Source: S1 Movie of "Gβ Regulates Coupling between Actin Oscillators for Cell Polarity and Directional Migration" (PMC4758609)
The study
The authors build a drug-inducible system to act quickly on the heterotrimeric G protein subunit Gβ in living Dictyostelium cells, and use it to ask what Gβ does in actin dynamics, polarity and directed migration.

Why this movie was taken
It is a test of the tool itself. Cells lacking their own Gβ express two fusion proteins: FRB-RFP-Gβ (RFP, presumably shown in red) and calnexinA-YFP-FKBP, an endoplasmic reticulum (ER) anchor (YFP, presumably shown in green). Rapamycin is a small molecule that can bind FRB and FKBP together; 1 µM is added at the start of the movie. Single panel, two-colour overlay, several cells in view; expression of the two proteins can differ between cells. One frame per minute, 61 frames, so about 60 min; no clock or scale bar is printed. The related timecourse in the paper used 10 µM latrunculin A to keep cells immobile; the caption does not say whether it is present here.

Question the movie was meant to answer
Where in the cells are the Gβ and anchor signals, and does the distribution of either change over time after rapamycin, and if so how fast and in which cells?

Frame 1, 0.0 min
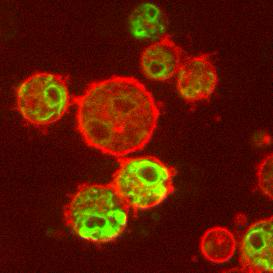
These Dictyostelium cells lack their native Gβ and rely on FRB-RFP-Gβ instead. Gβ normally works as a tight dimer with Gγ, whose lipid tail holds it on the inner face of the plasma membrane; there, chemoattractant receptors release Gβγ from Gα to signal to Ras and the actin machinery. The anchor, calnexinA-YFP-FKBP, sits in the ER membrane with FKBP probably facing the cytosol. Rapamycin should bridge FRB to FKBP, so the experiment asks whether Gβ can be pulled off the plasma membrane and held on the ER, away from its partners.

At time zero the two proteins still occupy separate compartments. Gβ outlines nearly every cell and its short surface projections, with a weaker internal pool that is probably cytosolic or on endomembranes. The anchor rings dark, nucleus-like spaces, as expected for the nuclear envelope, and fills ER sheets and networks inside the cell edge. Where the ER lies close under the membrane, overlap need not mean binding.

Expression varies usefully: two touching cells are rich in anchor, the largest cell and a small round one have much Gβ but little anchor, and one has anchor with scarcely any Gβ. If capture depends on anchor supply, these cells should respond differently. The rounded shapes would fit latrunculin, but do not prove it.

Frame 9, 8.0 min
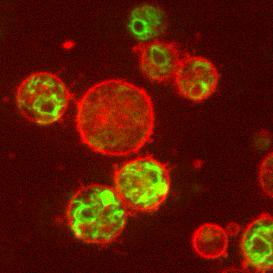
Gβ is still mostly on the plasma membrane eight minutes after rapamycin. It outlines even the two touching anchor-rich cells, and their nuclear envelopes and ER masses show no clear gain of Gβ. Some rims look a little thinner, but so does that of the anchor-poor large cell, so this is not evidence of capture. Rapamycin dimerisation can take only minutes in other systems. Here Gβ, probably still held by lipid-tailed Gγ, may have to leave the membrane or meet ER close beneath it before being trapped. An early, small transfer could also be hidden under the strong anchor signal.

The ER itself is far from static. In the lower anchor-rich cell, the nucleus and surrounding ER shift across the cell between 1 and 3 min, while the cells barely travel. Microtubule motors probably drive this, since such movement could continue with actin blocked. The large cell's two nucleus-like spaces drop from clear view by 5 min, probably by leaving the optical section.

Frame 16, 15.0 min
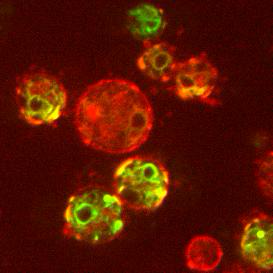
Gβ is now being captured, most strongly at the cell edge. In anchor-expressing cells, the continuous Gβ outline thins and breaks up while Gβ and anchor concentrate together in patches just under the membrane. Hints appear at about 10 min, overlap is clear by 12 min, and by 13–15 min the upper of the two touching cells carries long shared crescents.

This pattern suggests that rapamycin bridges Gβ still on the plasma membrane to FKBP on nearby ER. Each bridge would hold the membranes close and favour more, zippering them into contact patches. Gβ that detaches first and is caught on cortical ER could look similar at this resolution.

Deeper ER captures some Gβ too. From about 10 min Gβ inside these cells begins to follow the anchor, which it ignored before, and compact ER bodies in the touching cells brighten with Gβ by 12–13 min. A cytosolic pool of G protein, known in Dictyostelium (PMC6219514), could supply this. The nuclear envelopes of the touching cells stay mostly anchor.

Anchor supply matters: the small anchor-poor cell keeps a complete Gβ rim, while the large one's is about a quarter dimmer than at the start and has been turning beaded since about 13 min. Gβ left on the membrane may still signal.

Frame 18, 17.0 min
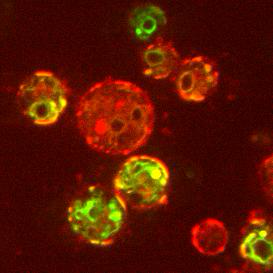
Gβ is gathering into fewer, longer ER-plasma membrane contacts, while the membrane between them empties. In the upper touching cell, the separate crescents of 15 min give way to an almost continuous arc of Gβ over anchor along about half the edge by 17 min, and the opposite side keeps only faint Gβ. Its neighbour gains sharp shared arcs at the cell-cell contact and at its far side, and the isolated anchor-expressing cell shows two at opposite ends. This fits a diffusion trap: Gβ probably slides along the membrane until rapamycin ties it to cortical ER, which extends the contact. ER movement or a focus shift could account for some individual arcs.

The large, anchor-poor cell's rim is now clearly beaded, and its faint anchor signal strengthens under the beads, so even scarce anchor is probably clustering Gβ, only more slowly. The small round cell still has a closed rim, but it too has become uneven: some stretches brighten while the faintest have dropped to about 60% of their starting level. Such local brightening is not what bleaching alone would do. The right-hand small cell's nuclear envelope also carries Gβ, supporting capture on deeper ER.

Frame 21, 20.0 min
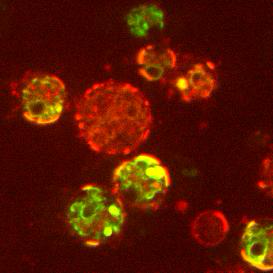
The contacts are coarsening: Gβ is gathering into fewer, larger patches over ER. The clearest case is the upper of the two small neighbouring cells, where scattered edge spots at 17 min become broad crescents by 20 min, with little Gβ between them. The upper touching cell keeps its shared arc, while in its neighbour the arc at the cell-cell contact fades, the far-side patch persists and one appears at the top. Patches therefore probably move or turn over, although rotation or focus could contribute.

Clustering also advances in the anchor-poor cells. The large cell's rim resolves into about ten separate contacts, none longer than about a tenth of the edge, perhaps because sparse anchor supports only small ones. In the small round cell, the uneven rim of 17 min gives way by 20 min to one bright Gβ crescent on an otherwise thin, dim rim. A very faint trace of anchor lies under that crescent, so very sparse anchor is the likeliest cause, although a membrane fold or bleb could add to it.

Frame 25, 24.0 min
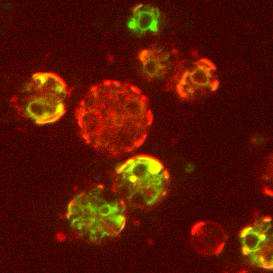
Gβ keeps consolidating in anchor-rich cells. The isolated anchor-expressing cell now holds most of its edge Gβ in two broad arcs over ER, leaving the opposite side nearly bare. Even the cell with scarcely any Gβ shows a faint shared arc at 24 min. In the large, anchor-poor cell growth is much slower: it still carries about ten contacts, each less than about a tenth of the edge, much as at 20 min. Scarce anchor may limit how far each contact can spread.

The contacts stay mobile. The lower touching cell loses its top and far-side patches and has arcs on its flanks by 24 min, while its upper neighbour's large arc persists. In the small round cell, one crescent becomes two roughly opposite ones by 22 min, which change position each minute. Faint anchor lies under its brightest crescents, so clustering by very sparse anchor is now likelier than a fold or bleb. Patches may slide along the membrane, or whole cells may roll.

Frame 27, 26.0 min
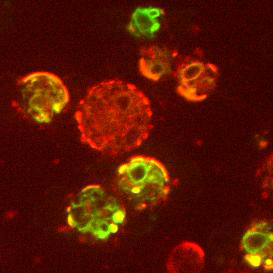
Captured Gβ stays concentrated in ER-plasma membrane contacts, but their layout is still being reshuffled. The isolated anchor-expressing cell goes from two arcs through several short ones at 25 min to one long arc over about half its edge at 26 min, with the far side almost bare. Contacts may have merged, though rotation or focus could contribute to so quick a change.

Deeper ER holds Gβ as well. The two small neighbours each carry a broad crescent, and the right-hand one also has a clear Gβ-bearing nuclear envelope. Compact ER bodies in both touching cells are now bright with Gβ. This is probably real capture rather than bleed-through, since equally anchor-rich ER in these cells showed no matching Gβ before about 10 min.

The small round cell shifts by most of its own diameter as its two crescents give way to one, so loose attachment and rolling probably explain much of its patch movement. The large cell's rim keeps its row of small contacts, some of them closely spaced along one flank.

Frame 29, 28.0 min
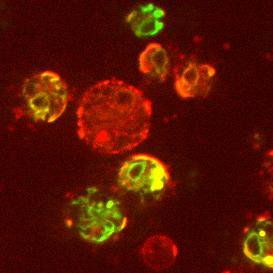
Captured Gβ remains in ER-plasma membrane contacts, with the large-scale transfer largely done in anchor-rich cells and the contacts still moving. The upper touching cell holds its shared arc throughout, while its neighbour loses the top arc and keeps a short one on the flank facing away from the isolated cell. That isolated cell's long arc breaks into separate pieces by 28 min, so the merger I suggested at 26 min was at best temporary; the cell may simply have turned within the optical section.

A large, compact ER body rich in Gβ appears beneath the upper cell's arc at 28 min, while those in its neighbour shrink from view. They probably moved through focus. Such bodies may be stacked ER, which overexpressed calnexin induces in mammalian cells, even with a monomeric tag (PMC2737311); a stack of anchor-bearing membrane would offer many FKBP sites.

The small round cell, displaced again, narrows its crescent to one patch on a thin rim. The large cell keeps beads and dashes. Its round internal Gβ body comes back into view, as it has repeatedly since early in the movie, without visible anchor, so it is perhaps an endosome rather than captured Gβ.

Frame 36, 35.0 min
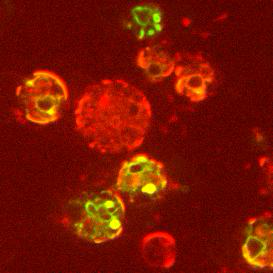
Captured Gβ stays in ER-plasma membrane contacts, but no single contact seems permanent. The upper touching cell's large arc, present since about 17 min, splits in two at 33 min and is a series of shorter patches by 35 min. Its neighbour does the reverse, gaining a long, thin shared arc along one flank at 34 min, and the isolated cell now carries two long arcs. Splitting and regrowth would fit cortical ER being pulled and remodelled beneath Gβ that can still slide in the membrane, though cell turning could also present different faces of the same contacts.

In the large cell, a nucleus comes fully into the section at 29–30 min with the faint envelope rim it also showed at the start. Its ER thus carries a little anchor, which would explain its beaded Gβ. Its internal Gβ body drops from view after 30 min; having come and gone before, it has probably just left focus. Gβ appears brighter everywhere at 35 min, but so does the cell-free background, so this is not new protein or release.

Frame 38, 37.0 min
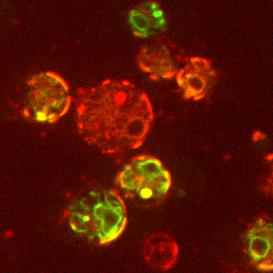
Captured Gβ stays concentrated where ER faces the plasma membrane, although it is not confined there. In the lower touching cell, ER strands now run from a sharply visible nuclear envelope to the flank, where ER packs beneath a long Gβ arc by 37 min, yet the envelope stays mostly anchor, with about as much Gβ as the cytoplasm around it. Edge Gβ is therefore probably still tied to the plasma membrane by Gγ while bridged to FKBP. Compact ER bodies in both touching cells nevertheless carry strong Gβ, and so does the right-hand small cell's envelope. That Gβ must have detached from the membrane or been caught from another pool.

The large cell's edge again resolves into separate patches, and a nucleus with a faint rim is in view. Its round internal Gβ body is back without visible anchor. The small round cell's crescent shifts, then weakens by 37 min to a thin, uneven rim with a trace of anchor along its brighter side, perhaps because the cell turned. The brighter Gβ at 35 and 36 min has faded with the background.

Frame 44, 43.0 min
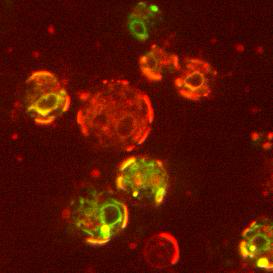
Captured Gβ keeps collecting in ER-plasma membrane contacts, now strikingly so in the large, anchor-poor cell. One flank there carries long, smooth arcs from about 38 min while nearby membrane empties, though its top stays beaded. Scarce anchor can therefore probably support extended contacts, only later. Contacts still split: the lower touching cell's long flank arc, continuous at 42 min, is two pieces by 43 min. Even the cell with scarcely any Gβ shows a long shared arc at 40 min.

Nuclei entering the section show again that deeper ER also holds Gβ. The isolated cell and both small neighbours carry it on their envelopes, whereas the lower touching cell's envelope stays mostly anchor. Some Gβ may detach, or a cytosolic pool may be caught; the ratio of Gβ to anchor could decide how visible it is.

The small round cell's crescent returns at 38 min and shifts along the rim, lengthening by 43 min. A faint band of anchor matches it, so even this trace of anchor is probably what holds Gβ there.

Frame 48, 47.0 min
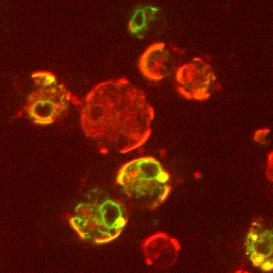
Captured Gβ is still redistributing among ER-plasma membrane contacts, and small contacts can apparently join. On the large, anchor-poor cell's lower flank, two patches separate at 45 min nearly touch at 46 min and form one smooth arc by 47 min; its beaded top also becomes more continuous. As contacts approach, more FRB-FKBP bridges could zip the gap shut, though a slight change in optical section could also join them. The upper small neighbour goes from patches to a crescent at 45 min, breaks up at 46 min and has one broad crescent by 47 min, leaving its opposite edge nearly bare.

In the upper touching cell, a nucleus enters view just beneath a long Gβ arc, yet its envelope stays mostly anchor, while the compact, anchor-rich ER body at the edge beside it is loaded with Gβ. Lying under the membrane is thus not enough; how densely the anchor is packed may matter too. Its neighbour loses its right-flank arc by 47 min while arcs below and on the opposite flank persist, so there is no uniform march toward one patch. The small round cell's crescent moves every minute, consistent with rolling.

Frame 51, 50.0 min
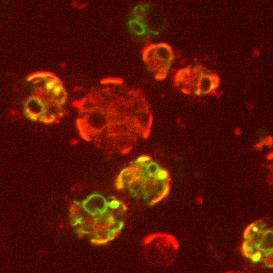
The large, anchor-poor cell now gathers its Gβ into a few separate plates, much as the anchor-rich cells did earlier. Its nearly continuous rim at 47 min has become, by 49-50 min, a straight plate at the top, an arc on each flank and a small patch below, with almost bare membrane between them. This fits Gβ draining into ER contacts, although so fast a change probably also includes a shift in optical section. The smooth lower arc I described as a join at 47 min is largely gone by 48 min, so that union was not lasting.

The upper touching cell's long arc shortens to a bright cap with separate flank arcs. In its neighbour, the nucleus and a compact ER body shift together toward the top, but the envelope remains mostly anchor. Both small neighbours again show Gβ on their envelopes, supporting some deeper capture.

The small round cell's crescent stays in place from 48 to 50 min while the rest of its rim stays dim, so it does not roll continually.

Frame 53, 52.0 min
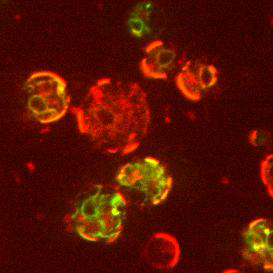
Captured Gβ is packing into sharply bounded ER-plasma membrane contacts, most clearly in the two small neighbours. The upper one goes from a broad arc plus a patch, through a scalloped edge at 51 min, to two thick plates with almost no Gβ between them. The other gathers ragged patches into one broad crescent. Gβ sliding to FKBP-rich contacts would do this, helped by ER movement or a change in optical section.

Deeper capture differs between these two cells. The upper neighbour's nucleus, now away from the plates, has an envelope with anchor but little more Gβ than the cytoplasm. In the other, Gβ is strongest where the nucleus abuts the cell edge, yet parts of the envelope clear of the edge also exceed the cytoplasm, so this is not all overlap with adjacent contacts.

The large cell keeps its left-flank plate, while its right-flank arc breaks up and fades as plates gather below. The small round cell's crescent moves to its flank; a separate patch at 51 min suggests merging or rolling. The cell with scarcely any Gβ again shows a small shared patch beside its nucleus, like those seen intermittently earlier.

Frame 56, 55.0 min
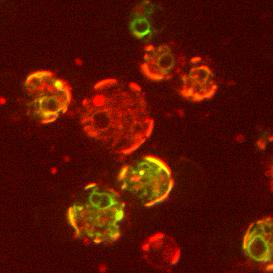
Gβ remains captured in discrete ER-plasma membrane contacts, which still form, split and disappear nearly an hour after rapamycin. In the large, anchor-poor cell, the lower-right edge goes from a short plate at 53 min to a row of patches at 54 min and a long arc at 55 min. Its left-flank plate slides downward, then shrinks, while two plates at the top persist. Neighbouring contacts could be zippering together, though a shifting optical section may contribute. The round internal Gβ body stays beside the top plate without visible anchor, so it is probably an endosome or membrane fold rather than ER capture.

The small round cell's crescent splits into two patches by 54 min and about three by 55 min. Rolling alone would not easily do this, and faint anchor lies under the main patches, so local clustering by a trace of anchor looks likelier.

In the lower touching cell, the nucleus moves close to the upper edge, yet its envelope stays mostly anchor. Nearness to the edge is therefore not enough; joining an edge contact probably needs ER directly against the membrane.

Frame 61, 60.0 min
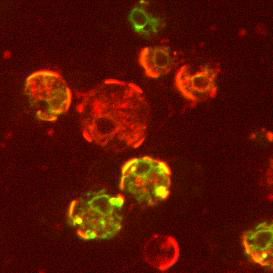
By 60 min, Gβ is still gathered into ER-plasma membrane contacts, with no sign of returning to an even rim. Capture therefore lasts, although individual contacts do not. In the large, anchor-poor cell, the two top plates largely persist, while the lower-right arc breaks at 56 min, is whole at 57 min, broken again at 58 min, rejoined at 59 min and only a patch at 60 min. Zippering and unzippering, or a shifting optical section, could do this.

The lower touching cell's nucleus comes right beneath a Gβ arc at 57 min, yet its envelope stays mostly anchor, perhaps because abundant FKBP dilutes captured Gβ. The right-hand small cell's envelope, however, carries Gβ all round at 60 min, clear of the edge crescent, and compact ER bodies in the touching cells hold it too. Some capture of detached or cytosolic Gβ on deeper ER therefore seems real.

The small round cell's patches resolve into one long crescent with a faint matching band of anchor. Overall, capture starts at about 10–13 min in every cell with much Gβ, then runs faster where anchor is plentiful: rims are halfway to their final patchiness by about 12–15 min, against 18–21 min in the two anchor-poor cells.

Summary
Gβ normally sits on the inner face of the plasma membrane, held by lipid-tailed Gγ, where it can signal to the actin machinery. Here rapamycin bridges FRB-tagged Gβ to an FKBP-tagged anchor in the ER membrane. At 0 min Gβ outlined most cells, while the anchor marked nuclear envelopes and internal ER. Little had changed by 8 min. From about 10-12 min, Gβ and anchor gathered together in patches at the edge of anchor-expressing cells, and by 15-20 min these had grown into crescents as the membrane between them emptied. Probably Gβ slid along the membrane until ER close beneath it trapped it, with new bridges zippering the two membranes together. Over the same minutes some Gβ also appeared on deeper ER, most clearly on compact ER bodies. The large, anchor-poor cell followed more slowly: its rim turned beaded from about 13 min, kept about ten small contacts at 20-25 min, and had longer arcs from about 38 min and separate plates by 50-60 min. Individual contacts split, moved and vanished, but Gβ never returned to an even rim.

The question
The movie answers this clearly for the main redistribution and its speed, and partly for its mechanism. Gβ begins mainly on the plasma membrane and the anchor on ER (0 min). Gβ then concentrates over anchor at the cell edge, first hinted at 10 min, clear by 12-15 min and extensive by 20 min. The anchor changes too, gathering beneath these patches even though its overall signal fades by about 40%, probably through bleaching. Capture begins within about 10-13 min in every cell with much Gβ. Its pace loosely follows anchor supply: rims are halfway to their final patchiness by 12-15 min in the better-supplied cells, but at about 18 and 21 min in the small round and large ones. The 35, 47 and 60 min frames show capture lasting. This movie has no vehicle control, although in the paper's S3 movie Gβ keeps an even rim before rapamycin and clusters only later. One optical section cannot separate bridged membranes from Gβ fully transferred to ER at the edge, nor does this movie show whether signalling stops.

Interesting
1. Captured Gβ favours ER-plasma membrane contacts over most nuclear envelopes, although the right-hand small cell's envelope clearly carries it from about 10-15 min and compact ER bodies become bright with it. Edge Gβ may stay membrane-tied while bridged, so it could be corralled rather than removed, while the deeper share may come from the cytosolic G protein pool known in Dictyostelium (PMC6219514). Moderately sure. Electron microscopy, a plasma membrane marker and a Ras-activity reporter would test this.

2. The small round cell, with the least anchor of the Gβ-rich cells, forms moving Gβ crescents from about 18-20 min. A faint band of anchor lies under them, which equally bright Gβ spots outside cells and in the large cell lack, so a trace of anchor seems enough to corral much of a cell's Gβ. Moderately sure, as the signal is close to the detection limit. Rapamycin on cells without anchor, and calibrated amounts of both proteins, would show how little is needed.

3. Compact, anchor-rich ER bodies are present in the two touching cells early on (clear by 5-10 min), so rapamycin need not have made them. In mammalian cells overexpressed calnexin stacks ER in this way even with a monomeric tag (PMC2737311). They take up Gβ only from about 10-12 min. Bleed-through is unlikely to explain it, because the same bodies showed no matching Gβ before then. They could act as a second trap for Gβ away from the membrane. Fairly sure of the uptake, unsure of the structure. Electron microscopy and photobleaching of Gβ in the bodies would test it.

